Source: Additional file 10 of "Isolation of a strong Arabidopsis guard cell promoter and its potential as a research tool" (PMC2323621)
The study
The authors look for a promoter to drive genes in Arabidopsis guard cells, the paired cells that form each stomatal pore. They test a candidate, pGC1 (from At1g22690), with several reporters, including a calcium sensor.

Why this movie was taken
It is part of the calcium imaging in intact plants rather than excised epidermis. Columbia plants carry pGC1::YC3.60; yellow cameleon YC3.60 is a FRET calcium sensor whose YFP/CFP emission ratio rises with calcium. A leaf of an intact plant was fixed to a cover glass with medical adhesive and viewed by epifluorescence on an inverted microscope. No calcium-changing stimulus is described. Usually the whole plant was under water, sometimes only the root; which applies here is not stated. The single panel appears to be a pseudo-coloured ratio image: orange-yellow means higher calcium, blue lower; white is not explained. Playback is 30 times real time. Frame interval and scale are not given, and no cell is labelled.

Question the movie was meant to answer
What does cytosolic calcium do over time in individual guard cells of an intact, unstimulated plant?

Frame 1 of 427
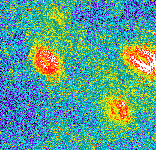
Each stoma is a pair of guard cells whose turgor sets the width of the pore between them. From other work, calcium enters their cytosol through plasma-membrane channels and from internal stores, and pumps and exchangers remove it. A rise can activate anion channels and inhibit proton pumping and potassium uptake, so the cells lose solutes and water and the pore narrows; without a priming signal such as abscisic acid, a rise alone may not do this (PMC4507714). In YC3.60, calcium-bound calmodulin wraps around its M13 peptide, bringing CFP and YFP closer and raising the FRET ratio. With no stimulus described, the movie asks whether guard cells hold calcium steady or change it on their own, and whether neighbours and sister cells do so together.

Three stomata stand out from the epidermis, and a fourth, much fainter patch above them is probably another stoma with little sensor or out of focus. This fits pGC1 confining the sensor largely to guard cells; the speckled ratio elsewhere comes from weak signal and says little about pavement-cell calcium. The stomata differ: the pair cut off by the field edge has the highest ratio, flanking a lower slit that is probably the pore region, while in the lowest-ratio of the three clear pairs one guard cell reads higher than its sister. That hints at cell-by-cell control of calcium, but unequal focus or sensor signal could contribute. One frame cannot separate a stable resting level from a passing transient.

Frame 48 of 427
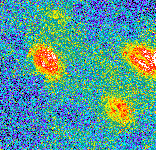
Guard cells of the edge stoma produce a calcium transient with no described stimulus, and the two sisters start it separately. After a dip that ends near frame 9, the sister nearer the field boundary climbs within about five frames, while the other stays low until about frame 20 and then rises in turn. By frames 28–33 most of both cells reaches what is probably the top of the scale, and by 48 both have fallen to or slightly below their starting ratios. Such a rise and fall probably means that calcium influx or store release briefly outpaced pumps and exchangers, which then caught up.

In the lower stoma, the guard cell that already read higher makes a small rise near frame 8 and a larger one near 27, when about two-thirds of it is at the top of the scale; it then returns close to where it began. Its sister barely changes. The third stoma only fluctuates slightly, and the surrounding epidermis shows no comparable rise, which argues against a field-wide lamp or focus change. The overlap between two stomata could reflect a shared cue or chance; one episode cannot decide. The edge pair's slit looks similar before and after, so no pore closure is evident. Its high initial ratio was therefore not a steady resting level.

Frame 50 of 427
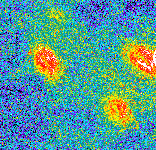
The edge stoma's guard cells keep clearing calcium, and no guard cell makes a clear new transient over these frames. Frame 48 reads low in all the clear stomata at once, so the higher values at 49 and 50 are field-wide flicker rather than calcium entry. Set against the frames just before 48, both edge sisters are still coming down together from their peak, with only scattered top-of-scale spots left, and they stay well above the surrounding epidermis. Removal therefore probably still exceeds influx and store release.

The lower stoma's apparent gain at 49–50 appears in both sisters and is no larger than this flicker, so it gives no evidence that one cell is gating calcium separately here. The third stoma holds its level. No pore visibly changes width.

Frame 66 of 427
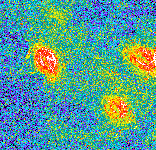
The edge stoma's guard cells finish clearing calcium after their transient and settle at a new, lower level. Their ratio falls in both sisters until about frames 57–61, with the highest ratios beside the slit largely lost, and then stays nearly flat to 66; any recovery is no larger than the flicker between frames. Pumps and exchangers probably brought the cells to a point where removal and entry balance, below the level at which the movie began.

The lower stoma's leading guard cell eases to a low near frames 57–61 and then begins a small rise by 63–66, while its sister gains little. The third stoma shows no such fall and reads slightly higher than at frame 50, with the sister facing the edge stoma still ahead. Its behaviour argues against a uniform field-wide cause for the edge pair's fall. No pore clearly changes width.

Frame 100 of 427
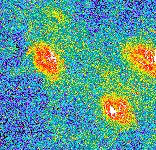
The lower stoma's guard cells raise calcium twice, first together and then in one cell alone. The quieter sister climbs steadily from about frame 66, the usual leader fluctuates upward, and both peak near 83–88 before falling by about 91. Then, between frames 98 and 99, the quieter cell jumps well above its sister, which does not follow. So the lead is not fixed to one sister, and each cell probably gates its own influx or store release. The ratio rises over the whole cell; the top-of-scale patch beside the pore lies where this cell already read highest, so it need not mark a special release site. No other stoma jumps at that moment, which argues against a lamp change.

The edge pair stays near its low level until about frame 93, when the sister nearer the field boundary starts a slow climb that its partner does not share. In the third stoma, the sister facing the edge stoma rises modestly to about frame 81 and then eases, so the stomata are not in step here. No pore clearly narrows.

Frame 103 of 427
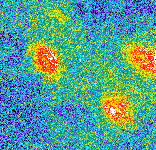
The formerly quieter guard cell of the lower stoma holds its calcium high on its own rather than passing the rise to its sister. Its ratio is nearly flat at the raised level from frame 100 to 103, with the high-ratio patch beside the pore persisting, while its sister stays within the flicker between frames. Entry or release in this cell is probably nearly matched by removal, although a patch at the top of the scale could hide further change. The rise involves the rest of the cell as well as the patch, which favours a whole-cell calcium increase showing most clearly where cytoplasm and sensor are thickest.

The third stoma's small changes around frames 101–102 are too short to call a transient. In the edge pair, the sister nearer the field boundary remains slightly raised after its slow climb, while its partner stays near its low level. The edge slit's loss of contrast at frame 103 is too brief to count as pore closure.

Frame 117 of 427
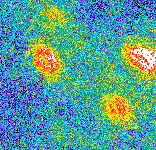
The edge stoma develops a second calcium transient while the lower stoma clears its own rise, so the two pairs are moving in opposite directions. The guard cell nearer the field boundary, which had already begun to climb slowly, steepens from about frame 106 and is mostly at the probable top of the scale by 117. Its sister follows roughly ten frames behind and is still rising. This is the same order as in the first transient, so one sister may be more excitable, or may receive a shared cue earlier. Influx or store release has probably outpaced removal again, which suggests repetitive spontaneous transients.

In the lower stoma, the cell that rose alone keeps its raised level to about frame 106 and loses it over 108–113, while its sister hardly changes, so the original leader again reads higher. The moment at frame 112 when every stoma looks low is field-wide flicker, not a calcium dip. The third stoma is otherwise nearly steady. A field-wide cause cannot explain the opposite trends. No pore clearly narrows.

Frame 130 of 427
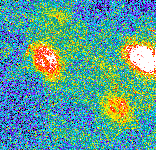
The edge stoma's second calcium transient spreads from the leading guard cell to the whole pair. The lagging sister catches up by about frames 120–123, and by 130 nearly all of both cells is probably at the top of the scale. Influx or store release therefore still exceeds removal, or has held calcium high, and clipping hides whether the true level is still climbing. The lag could mean that both cells answer a shared cue with different delays; direct coupling is less likely, because plasmodesmata seen between sister guard cells degenerate as the cells mature (PMC9917297).

Other guard cells gain calcium at about the same time. Both sisters of the third stoma rise between about frames 113 and 130, and one guard cell of the faint fourth stoma flashes briefly, peaking at 118 and fading within a few frames. Only the lower stoma stays low. Wall sharpness in the epidermis does not change, so refocusing is an unlikely cause; a shared cue is possible, although the differing time courses also fit separate events. The edge slit almost vanishes by 128–130. Blurred light from both high-ratio cells could fill it, so this does not establish pore closure.

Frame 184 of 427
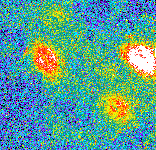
The edge stoma's guard cells partly clear the second calcium transient, then refill and hold calcium high. The sister nearer the field boundary falls first, from about frame 137, and its partner follows; around 145–150 about two-thirds of each cell is still at the top of the scale. The first sister is full again by about 160 and the second by about 165, and both stay there until a few lower spots return near 184. Removal probably gained only briefly before influx or store release resumed. This refill follows the second rise much sooner than the second followed the first, so the activity repeats without a fixed period, although clipping hides the true peaks.

The slit reappears as the ratio falls and fades as it rises again, which favours blur and clipping over pore closure for its loss at frame 130.

The third stoma's sisters part company: the one facing the edge stoma peaks around frames 132–140 and declines by about 165, while the other stays raised until about 175. The lower stoma stays low with only small fluctuations. Neither shares the edge pair's refill, so a field-wide cause remains unlikely.

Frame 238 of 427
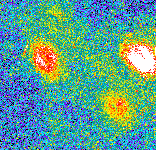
The edge stoma's guard cells keep calcium high, and its sisters dip at different times. The one nearer the field boundary loses part of its top-of-scale area from about frame 185 to 200, while its partner stays nearly full until a smaller dip near 197–203. Both are full again by 211 and remain nearly so to 238, with only a few spots returning near the slit. Influx or store release probably keeps pace with removal in each cell separately, but clipping could hide larger oscillations, so I would not count each refill as a new transient.

The third stoma sags slightly by 192–196, rebounds briefly near 199, and later raises calcium mainly in the sister facing away from the edge stoma, from about frame 232 to 238. One guard cell of the faint fourth stoma flashes again around 208–213. The lower stoma stays modest, apart from a small gain in one sister near 227–231. These changes fall at different times in different cells, so lamp drift or general bleaching explains them poorly. No pore closure is evident.

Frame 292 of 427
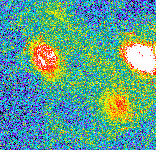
The edge stoma's two guard cells lower their calcium separately, each while the other stays at the probable top of the scale. The sister nearer the field boundary dips first, to about 60% of its area at the top near frame 247, and is full again by 254. Its partner holds through that dip, then makes its own around 268–275, losing about a third of its top-of-scale area before refilling by 280. Both are nearly full to 292. Removal probably gained briefly in one cell at a time before influx or store release caught up, which supports separate control in each sister, although clipping could hide smaller falls in the other.

The third stoma also behaves cell by cell. The sister facing away from the edge stoma loses its raised calcium by 257–261 and then climbs within about ten frames to a higher level at 277–281, while the other gains only slowly. The lower stoma stays modest, with one small, brief gain in one sister near 262–268, and the epidermis is unchanged. The edge slit is too obscured to judge closure; the third stoma's pore does not clearly narrow.

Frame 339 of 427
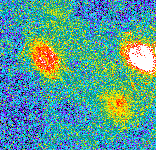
One guard cell of the edge stoma clears calcium alone and then regains it, while its sister stays in the prolonged high state. Nearly all of the pair is at the probable top of the scale at frame 300. The cell farther from the field boundary begins to fall near 306, keeps only about a third of its area at the top by 313–318, and has refilled by about 331; its sister stays more than 90% full throughout. Removal probably outpaced influx or store release in that cell for a while before the balance shifted back. This is its deepest fall since the second transient, though clipping hides the true size.

The third stoma stays high until about frame 322, with a short dip in one sister near 313, and then declines to 339. Both sisters of the lower stoma make a small rise over about 309–323 and lose it by 330. The lower pair therefore gains calcium while one edge cell loses it, which argues against lamp, focus or bleaching as a common cause. Frame 339 itself reads low in all the clear stomata, partly through field-wide flicker. No pore clearly narrows.

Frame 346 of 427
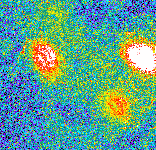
The third stoma's guard cells regain some calcium, mainly in one sister. Part of the apparent recovery is field-wide flicker, because frame 339 reads low in all the clear stomata, but by 343–346 the sister facing the edge stoma stands above its level just before that frame, with more of its area at the top of the scale, while the other gains little. Influx or store release has probably edged ahead of removal again in that cell, making this a shallow fluctuation around a fairly high level. Bleaching, which does not readily reverse, explains the earlier fall poorly.

The edge stoma's pair was already almost full and stays so, with clipping hiding its true level. The lower stoma only flickers around its modest level. The third stoma's gain is therefore not matched elsewhere, so neither a shared cue nor refocusing is needed to explain it. The epidermis shows no comparable rise, and no pore clearly narrows.

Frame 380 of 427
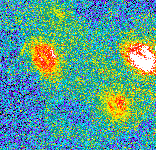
The edge stoma's guard cells hold calcium high until about frame 375, and then one of them begins to clear it. Apart from a few spots near 365, nearly all of the pair is at the probable top of the scale. From about 376 the sister nearer the field boundary loses part of its top-of-scale area, down to about 70% by 380, while its partner stays about 90% full. Removal has probably moved ahead of influx or store release in that cell, and a strip that is probably the slit becomes visible again.

The third stoma's regain at 346 was short-lived. The sister facing the edge stoma falls by about 352–359, its partner follows more slowly over about 358–371, and both stay low to 380. This decline comes about 25 frames before the edge cell's, so the two stomata are not moving together here, and a shared cue or refocusing explains the sequence poorly. The lower stoma stays modest and only flickers. No pore clearly narrows.

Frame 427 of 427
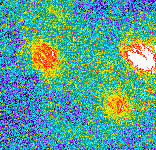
The edge stoma's guard cells end the movie in another oscillation within their prolonged high-calcium state. Both refill to the probable top of the scale by about frames 390–394. The sister nearer the field boundary then eases and falls sharply after about 409, keeping only about a third of its area at the top near 416, while its partner dips less and slightly later, near 420. Both partly refill by 427. The third stoma rises in both sisters to a small peak around 390–395, declines by 419, and ends low after a brief gain. The lower stoma only flickers.

The two higher pairs rise and fall at similar times here, so a shared cue remains possible. Epidermal wall sharpness hardly changes around the fall at 416, so a sudden focus change is unlikely. Over the whole movie, though, the opposite trends between stomata, the separate dips of sister cells and the edge pair's lasting elevation support spontaneous calcium changes controlled largely stoma by stoma and often cell by cell. No pore clearly narrows, although blur and clipping limit that test and these rises may not be enough to drive closure.

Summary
Guard cells set cytosolic calcium by balancing influx and store release against pumps and exchangers, and YC3.60 reports that balance as a FRET ratio. In other work, sufficient or suitably repeated rises drive solute loss and pore closure. Here, without a described stimulus, the stomata behaved differently. The edge pair made a transient peaking near frames 28–33, fell to a low by about 57–61, and stayed there until about 93. A second rise then filled the pair by 130. Both times the sister nearer the field boundary led, by about ten frames or more. Calcium then stayed high to frame 427, with dips often confined to one sister. In the lower stoma, one guard cell peaked near 27, both rose near 83–88, and the other cell rose alone over 99–108; the pair then stayed modest. The third stoma fluctuated around a fairly high level, with broad rises near 132–140 and 277–322. A faint fourth stoma flashed near 118 and 210. No pore clearly narrowed, although blur and probable clipping limit that test. Real times are unknown because the frame interval is not given.

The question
The movie answers this partly. Guard cells in this intact leaf did not all hold calcium steady: some raised and cleared it repeatedly, largely stoma by stoma and often cell by cell. Opposite trends at 108–117, when the lower stoma cleared calcium as the edge pair gained it, argue against a field-wide artefact. Epidermal walls sharpened and blurred only gradually, so sudden refocusing is unlikely. Single frames flicker together, so changes lasting one or two frames in all stomata are not calcium events. "Spontaneous" is provisional: mounting, adhesive or submergence could act as stimuli, and blue light, which may include the CFP excitation, can promote calcium release from the endoplasmic reticulum (PMC13150291). Few stomata, an unknown frame interval and clipped peaks prevent reliable periods, amplitudes or concentrations. The rises near 113–130 and the similar swings in the two higher pairs after 385 leave a shared cue possible.

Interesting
First, sister guard cells act separately. In the edge pair one cell dips near 247 and the other near 271 and 316, each while its partner stays high; in the lower pair the lead switches. Each cell probably gates its own calcium; confidence is fairly high for the separation, lower for the cause. Unclipped per-cell traces, plus laser stimulation of one sister, would test this.

Second, the edge pair shifts from a discrete transient to a prolonged high state without clear closure. In the study's second film the large rises clear, so this is not the only pattern. In other work, spontaneous rises do not activate the anion channel SLAC1 unless abscisic acid primes the cell (PMC4507714), which could explain the lack of closure; stress or damage could also sustain the rise. Confidence is moderate for the shift, low for its meaning. Aperture measurements, viability staining and later ABA treatment would help.

Third, the high-ratio patch beside the lower pore at 99–108 probably is not a separate release site, because the rest of that cell rose nearly as much and the patch was already its brightest area. Confidence is moderate. Fast optical sectioning with separate CFP and YFP traces, which should move in opposite directions, would test this.

